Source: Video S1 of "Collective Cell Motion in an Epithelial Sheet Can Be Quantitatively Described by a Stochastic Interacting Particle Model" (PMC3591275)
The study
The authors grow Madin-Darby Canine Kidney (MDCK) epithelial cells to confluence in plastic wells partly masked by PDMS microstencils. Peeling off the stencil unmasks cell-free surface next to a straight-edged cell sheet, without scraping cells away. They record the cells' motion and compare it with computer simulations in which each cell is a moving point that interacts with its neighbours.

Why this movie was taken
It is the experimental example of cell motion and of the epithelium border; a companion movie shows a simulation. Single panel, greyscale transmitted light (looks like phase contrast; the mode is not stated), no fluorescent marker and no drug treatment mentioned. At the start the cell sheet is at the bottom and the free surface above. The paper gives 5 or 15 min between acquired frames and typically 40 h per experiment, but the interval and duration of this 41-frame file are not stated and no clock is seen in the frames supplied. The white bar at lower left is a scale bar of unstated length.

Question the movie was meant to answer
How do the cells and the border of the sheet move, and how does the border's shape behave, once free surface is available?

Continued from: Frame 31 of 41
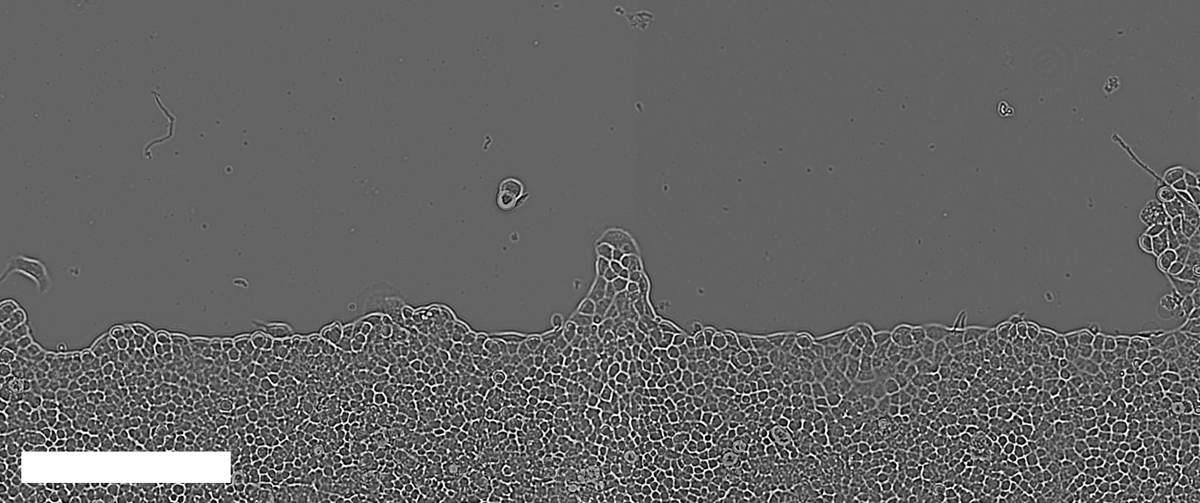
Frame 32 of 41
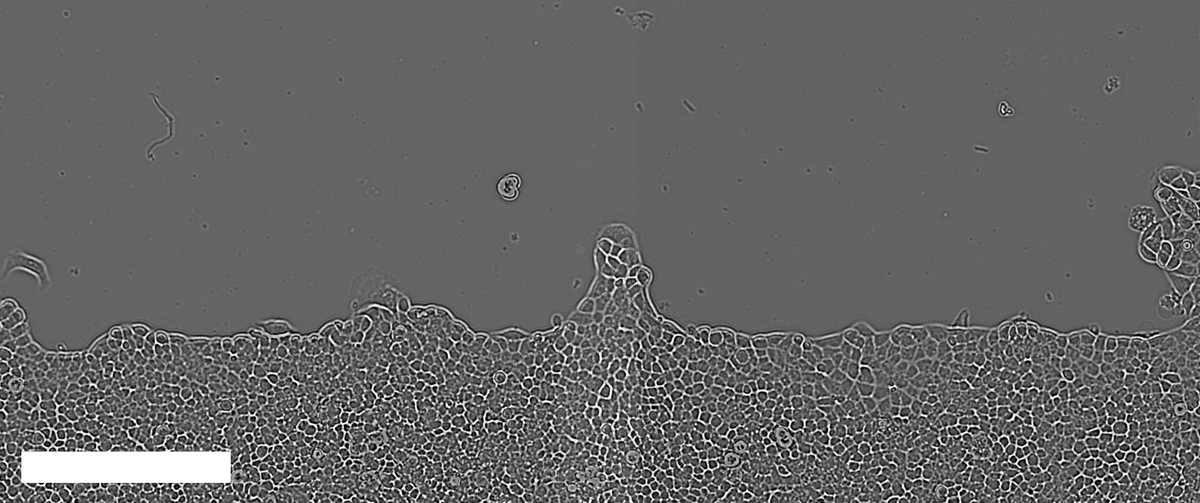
The new leader on the first projection is now committing more than its edge. Its thin fan extends farther beside the shoulder and granular cell contents appear beyond the old margin, so a cell body is probably following its lamellipodium outward. The edge cells just beneath it also move out, by roughly half a cell width, while those to either side barely move. Group advance has therefore begun, still only a few cells wide.

The established finger lengthens only slightly under its leader's cap, with the compact followers still joined behind it. On one flank, just below those followers, an edge cell rounds up and bulges from the formerly smooth margin. Mitotic rounding is likely but no daughters are seen; local loss of adhesion or weaker marginal tension could also let it bulge. Below it, the margin curves inward smoothly, consistent with tension along the neck.

The isolated pair stays rounded and becomes more compact, without clear daughters, leaving mitosis or detachment open. On the multicellular lobe, the granular rounded body that it has carried since entering view still sits at the edge, and now stands out as the margin shifts beside it. It is probably a dead or dying cell stuck there, rather than one newly expelled.

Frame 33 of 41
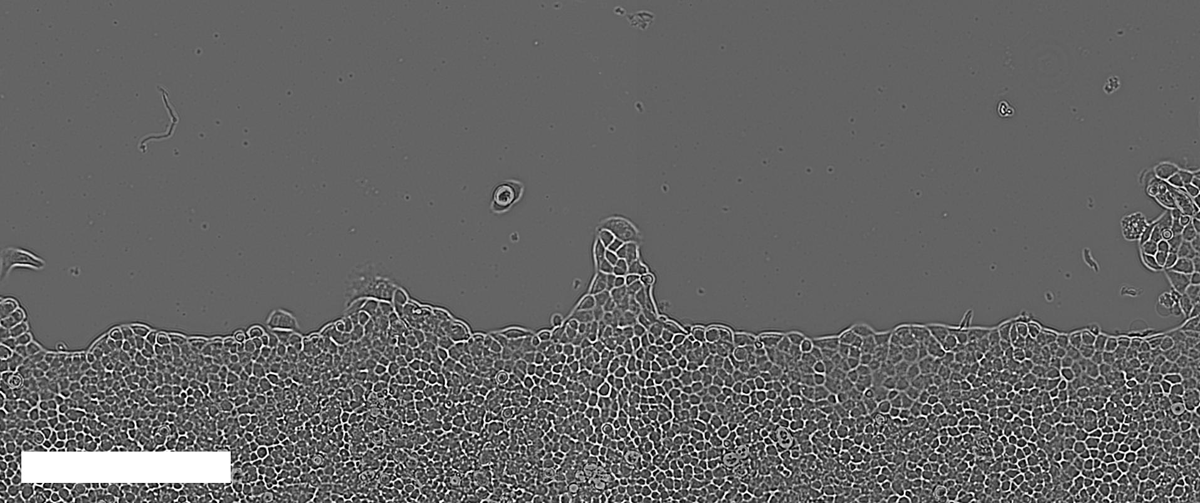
The finger keeps advancing as one coupled group. Its leader's thin cap edges farther outward and the compact followers stay joined behind it, so protrusion and cell-cell adhesion remain balanced. The rounded flank cell gives way to a smaller compact body, with another small cell bulging just above. This fits division, though cleavage is not seen and partial respreading is possible. The margin below remains smoothly concave, consistent with continued tension along the neck.

The younger leader is already drawing its group out. Its granular fan stays thin and ragged but reaches farther, and the row beneath it advances about half a cell width with it, along a smooth bright boundary between leader and followers. Ragged protrusion therefore does not mean failed traction here. Between this projection and the near end of the field, a low edge cell swells into a rounded dome, possibly entering mitosis.

The isolated pair puts out thin skirts at both ends around a still-rounded body, showing renewed adhesion and arguing against death of the whole pair. The crescent-shaped cell draws out a tapered tail as it shifts, resembling independent migration. Most of the border holds still.

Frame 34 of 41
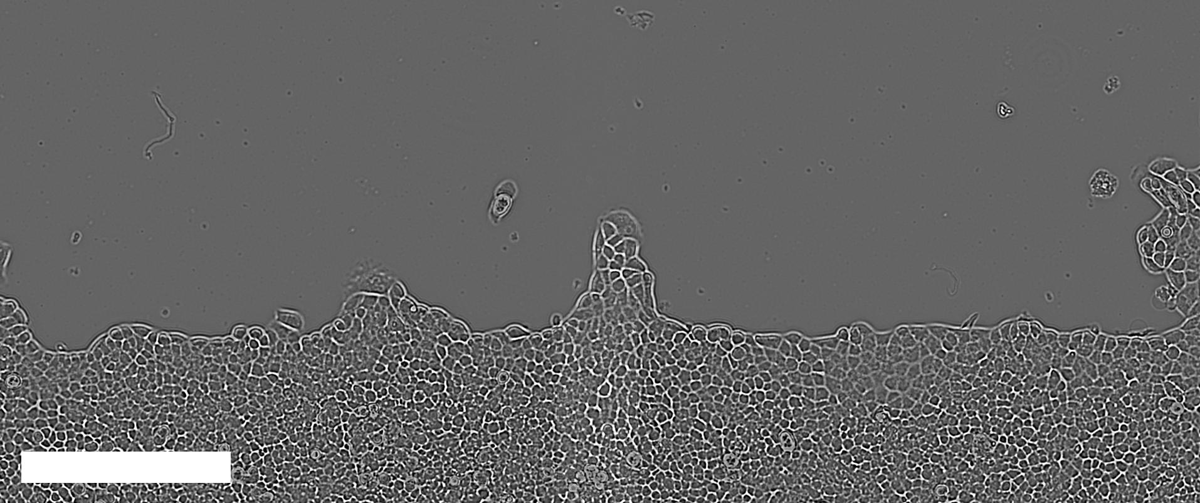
The finger still advances as a coupled group, but only slightly, and its flanks tighten. The leader's thin cap broadens and edges outward with the compact followers joined behind it. One flank now forms an almost continuous, straight, bright margin from the leader's shoulder toward the neck. On the opposite flank the small compact body sinks partly into the margin but remains distinct, and the contour above it smooths. Tension there may be recovering, perhaps through a shared actin cable.

On the first projection, the granular fan reaches a little farther again and the row beneath it follows by a fraction of a cell width, so leader and followers keep moving together. The nearby domed edge cell becomes lower and angular without clear daughters, favouring respreading over mitosis.

The granular body on the multicellular lobe is gone, and a similar one lies free nearby, so it has probably come loose. It was never seen as part of the layer, so this does not show that the lobe expelled a living cell. The isolated pair spreads a broader skirt at one end and lengthens, so it is re-adhering. The crescent-shaped cell has mostly left view, still separate from the sheet.

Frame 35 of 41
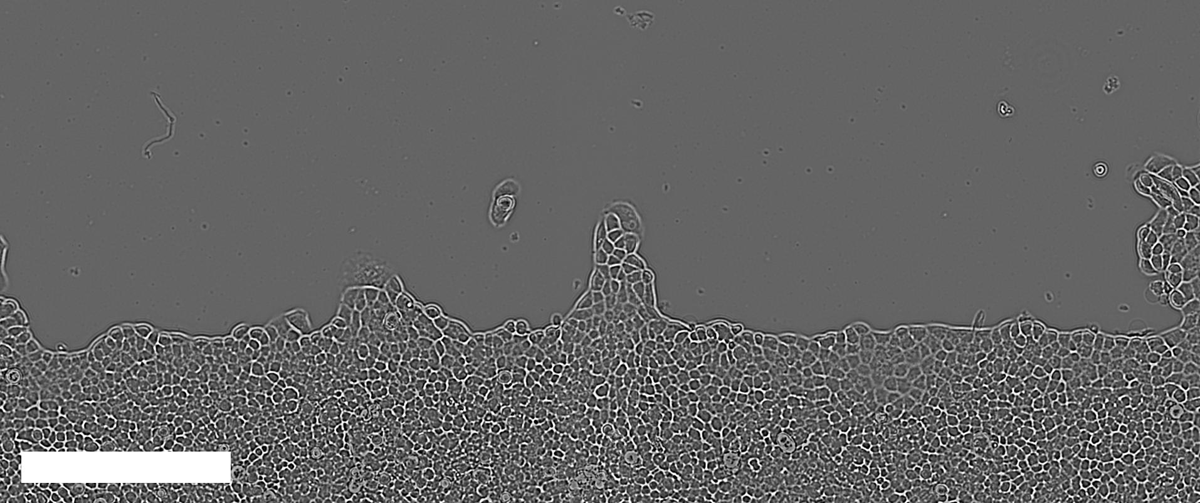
The finger keeps inching outward while the border beside it adds cells without advancing. The leader's thin cap moves slightly farther with its compact followers still attached. At the neck, the stepped flank facing the first projection straightens into an oblique margin, and the cells behind it look broader and fainter. Tension along the margin, pull from the tip, or both would do this.

In the concave stretch between the projections, a low, lens-shaped edge cell is replaced by two small rounded cells side by side. Division is the likeliest reading, though cleavage falls between frames. The arc stays in place, so division here does not by itself drive outgrowth.

On the first projection, the granular leader keeps drawing its followers out: the row beneath moves outward by about half a cell width and its cells begin to lengthen toward the tip, while a flank cell rounds up. Nearby, the angular edge cell draws into a pointed lip, supporting respreading.

The isolated pair flattens further, strengthening the case for re-adhesion. The free granular body near the lobe disappears, with only a smaller round body close by, consistent with poor attachment or death.

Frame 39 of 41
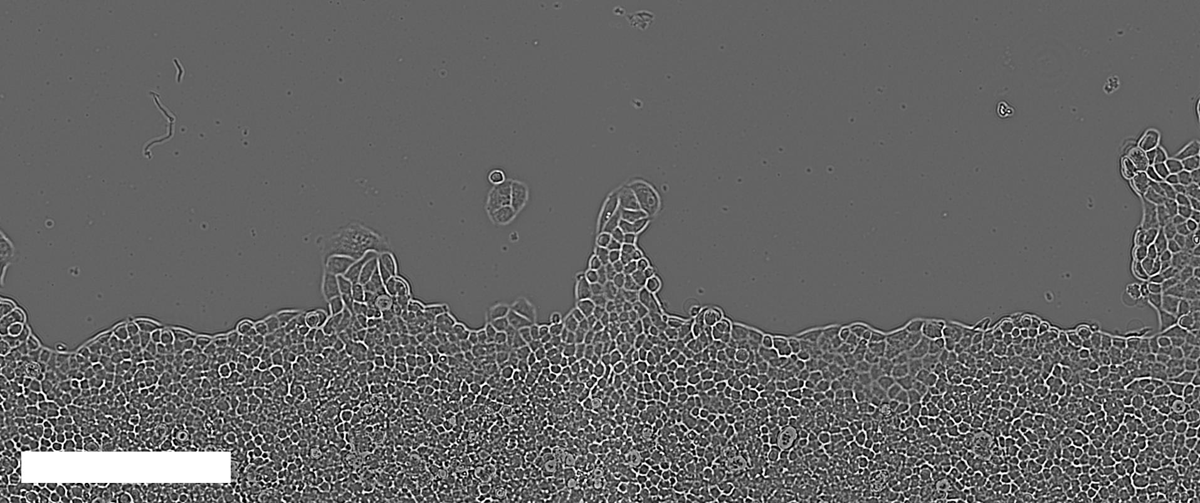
The first projection now grows into a second finger. Its granular leader's fan moves outward, and the row beneath follows by almost three cell widths, its cells lengthening and broadening, while the flank away from the older finger steepens. The group has advanced steadily since its leader spread, so the leader's adhesions probably transmit traction through junctions, with followers crawling too.

The arc between the fingers also breaks its smooth contour. The two small rounded cells spread into thin, flattened plates and then ragged lobes just ahead of the margin. Division may have locally disrupted a marginal actin cable, so its lack of immediate outgrowth did not rule out a later contribution.

The older finger still advances; its leader becomes a rounder cell leaning to one side, and rounded cells bulge from its flanks.

The isolated pair flattens fully and shows branching partitions suggesting three or more cells, which favours mitosis as the cause of its earlier rounding. The bright sphere beside it appears suddenly, so it probably drifted in.

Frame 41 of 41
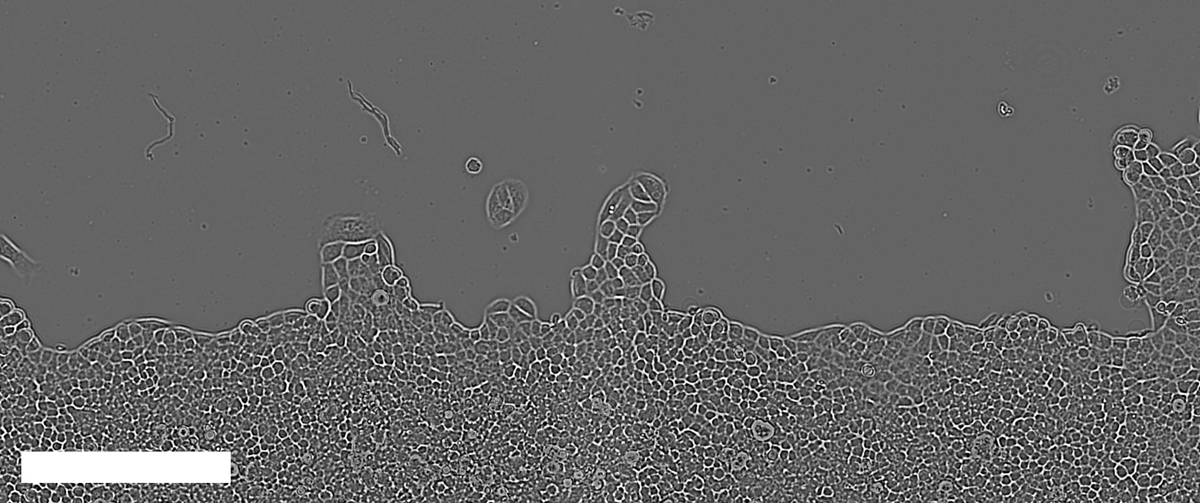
The sheet ends the movie with two multicellular fingers and a broad lobe at the far end, while most of its border has advanced little. On the younger finger, the leader flattens into a broad, granular cap, and its boundary with the followers becomes a nearly straight, bright line again. The row behind moves outward, but the long follower cells give way to shorter, more polygonal ones. Neighbour exchange or division has probably relieved their stretch while junctions kept the group connected.

The older finger edges outward and leans further to one side, its narrow shaft still continuous, so cohesion holds under uneven pull at the tip. By contrast, the group at the near end that lost its leader still sits where it was left behind. The ragged cells in the arc regain smooth, domed outlines without becoming leaders, so the disruption I proposed there was at most brief. The isolated colony stays spread, while the sphere moves away from it, supporting loose attachment.

Overall, free space roughens this border: local protrusion and coupled following amplify a few bulges, and marginal tension probably restrains the stretches between. Only tension measurements or an actin label could test that mechanism.

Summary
MDCK cells move as a coupled sheet. Edge cells crawl into free space, cadherin junctions pass forces between neighbours, and contractile actin along the margin probably restrains outgrowth; molecular roles come from other work. Times are frame numbers because the interval is unknown.

In frames 1-9 the border lags: a small notch opens and heals, and the front stays near the stencil line, while deeper rows slip away from the free surface by almost a cell width. From about frame 12 groups of edge cells bulge outward. A second bulge starts by frame 15 and is pointed by 22; a leader spreads a lamellipodium on it from 23-25, and it becomes a narrow finger by 27-33. At the near end of the field another group gains a leader at 21-22 and advances until that cell tears free at 28-30; the group then stops. A thin granular leader appears on the first bulge at 30-31, and its followers advance steadily with it into a second finger by 39-41. At the far end, a multicellular lobe of unseen origin enters from about frame 17, meets the sheet by 29 and becomes a broad third outgrowth. Between these groups the sheet advances little. Probable divisions occur throughout, at the edge and deeper.

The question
Free surface makes the border move unevenly. After a lag, a few groups of connected cells advance far while the stretches between them creep, so the nearly straight edge roughens into fingers separated by smooth, often concave arcs. By frame 41 the two finger tips lie roughly 14 and 10 cell widths beyond the starting line, the arc between them about three, and the flattest stretches about one. Small irregularities can heal (frames 4-9), but some bulges are amplified. Frames 1, 12, 27, 33 and 41 show this best. The companion simulation also grows a few fingers from a nearly straight border, but that resemblance does not identify the forces here.

The movie answers clearly how this border's shape behaves, but only partly how cells move: leaders, followers and a slow early inward drift are visible, yet complete single-cell tracks are not available. It does not establish the mechanism. Leader traction, follower crawling, crowding and marginal tension remain inferred, and one field cannot show how typical the fingers are.

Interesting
1. Leaders follow bulging, then go with faster outgrowth. Both fingers bulged before a leader was visible. The older tip then sped up about twofold, from roughly 0.3 to 0.6 cell widths per frame, and the younger group went from almost stalled to a similar pace. The group whose leader tore away stopped at once. In other MDCK sheets, followers raise traction before a leader emerges (PMC6110746). Leadership may be both a consequence and a cause of outgrowth. Moderately sure of the order; only three cases, one at the edge of view. Test with Rac activity imaging, traction microscopy and laser ablation of leaders.

2. The rows near the border become more crowded while fingers form: between frames 1 and 21 the number of outlined cells in a fixed strip there rises by about a third, and deeper cells shrink by about a tenth. Proliferation may outpace escape through the few fingers, or cells may flow in from outside the field. Later, deep outlines break up, so crowding or layering there cannot be judged. Fairly sure of the early crowding, unsure of its cause. Test with nuclear tracking, division counts and a proliferation inhibitor.

3. A floating cell or pair lands on the free surface by frame 8, spreads as a pair (25-29), rounds within a few frames (30-32), then respreads with more partitions (36-41). At least one cell has probably divided, so growth here needs no sheet; whether sister cells keep synchronous cycles is open. Low to moderate confidence. Test with FUCCI and nuclear labels in many isolated pairs.

